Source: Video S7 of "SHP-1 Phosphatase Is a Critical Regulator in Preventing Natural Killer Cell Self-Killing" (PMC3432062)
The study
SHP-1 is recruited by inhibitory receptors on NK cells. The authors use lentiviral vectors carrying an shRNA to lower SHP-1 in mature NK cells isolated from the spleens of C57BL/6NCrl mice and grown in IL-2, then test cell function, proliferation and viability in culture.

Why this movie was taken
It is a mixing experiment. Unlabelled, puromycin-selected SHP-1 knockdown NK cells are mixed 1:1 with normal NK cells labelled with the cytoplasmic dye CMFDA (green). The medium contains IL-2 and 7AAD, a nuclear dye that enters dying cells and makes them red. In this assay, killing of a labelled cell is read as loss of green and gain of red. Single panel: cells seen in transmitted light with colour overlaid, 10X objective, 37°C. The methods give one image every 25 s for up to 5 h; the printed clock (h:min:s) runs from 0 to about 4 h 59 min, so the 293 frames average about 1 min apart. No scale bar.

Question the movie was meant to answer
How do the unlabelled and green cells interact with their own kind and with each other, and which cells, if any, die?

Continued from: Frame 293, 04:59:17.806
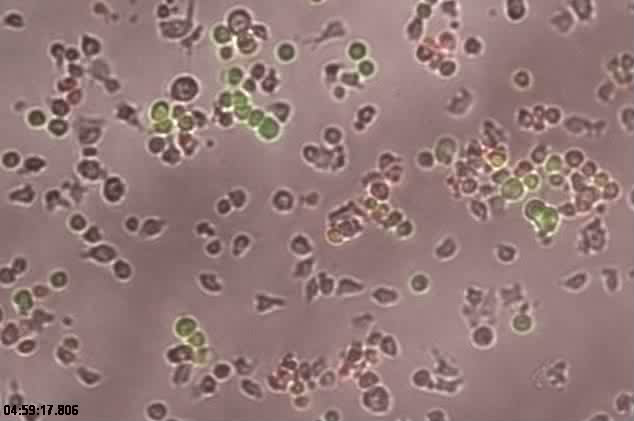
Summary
NK cells sample neighbours by touch. Activating signals can commit them to release perforin and granzymes, while inhibitory receptors, partly through SHP-1, restrain this. From 0 to about 15 min, both populations mostly probe and release, although some same-kind clusters hold, notably the large CMFDA-bright clump. A 7AAD-positive remnant becomes anchored among the central unlabelled cells at about 34 min. By 28–43 min, mixed contacts last for minutes; unlabelled cells ring a labelled cell, then disperse by about 1 h, leaving it dye-filled. Scattered deaths accumulate between 1 and 2 h. From about 2.5 h, cells collect into mixed crowds. After 3 h, 7AAD-positive bodies become clearly more frequent, at first mostly without CMFDA, and in the last half hour at least as often with both dyes. Several suspected attacks on labelled cells weaken on follow-up: the anchored labelled pair outlives many contacts, and a cell that pales beside a large granular unlabelled cell (about 3 h 43 min) keeps its total dye until a focus shift. One labelled cell beside the clump does lose about half its CMFDA between about 03:28 and 03:44 against unlabelled cells, without 7AAD. By 4 h 59 min, large crowds hold living and dead cells together, partly because corpses are carried in. Attack is possible, but no attacker is traceable.

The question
Partly answered. Both populations touch their own kind and each other. Most followed mixed contacts end with the labelled cell intact, as after the ring of unlabelled cells at 43 min to 1 h 02 min. That differs from IL-2-activated human NK cells meeting susceptible tumour cells, where most contacts led to lysis (PMC1828617). Cells of both kinds apparently die. Bodies with 7AAD alone rise from one or two at a time at the start to about twelve near 3 h 30 min. Those with both dyes rise from about two before 3 h to six, then about a dozen by the end (04:59:17). In the paper's own YAC-1 killing movie (S1), dying labelled targets can carry both dyes, so the late increase suggests real death among normal cells. This fits killing in both directions, but does not establish it. In the separate shEGFP control (S5), which has no SHP-1 knockdown, some 7AAD-positive cells also appear late in a sparse culture, so unaided death contributes. Labelled victims that lost all their CMFDA, drifting corpses and the absence of a mix without knockdown leave the killer and the true bias unresolved.

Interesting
1. Living NK cells gather on 7AAD-positive remnants, and crowds later loosen. Corpses may expose adhesive or activating ligands, or simply be sticky. I am fairly sure of the association, not of the cause. Adding pre-killed, labelled NK cells or inert beads, with and without integrin or phosphatidylserine blockade, would test this.

2. The field grows much more crowded, mostly by about 2.5 h, and dye-filled cells about double as well, from roughly 22 to 45. Both populations gaining together favours settling or migration over division, and no division was clearly seen. Focus steps that sharpen outlines exaggerate the rise, but it is clear even between them. It matters because density alone would raise contact and aggregation. Wide-field tracking with a division marker would separate these sources.

3. Thin strands link some separating cells, and the labelled pair joined at about 2 h draws together as its strand shortens. Tethers could restore contact or pass on signals. I am fairly sure of the strands and their shortening, and unsure of their function. Faster, higher-magnification membrane and calcium imaging, with strands cut by laser, would test this.

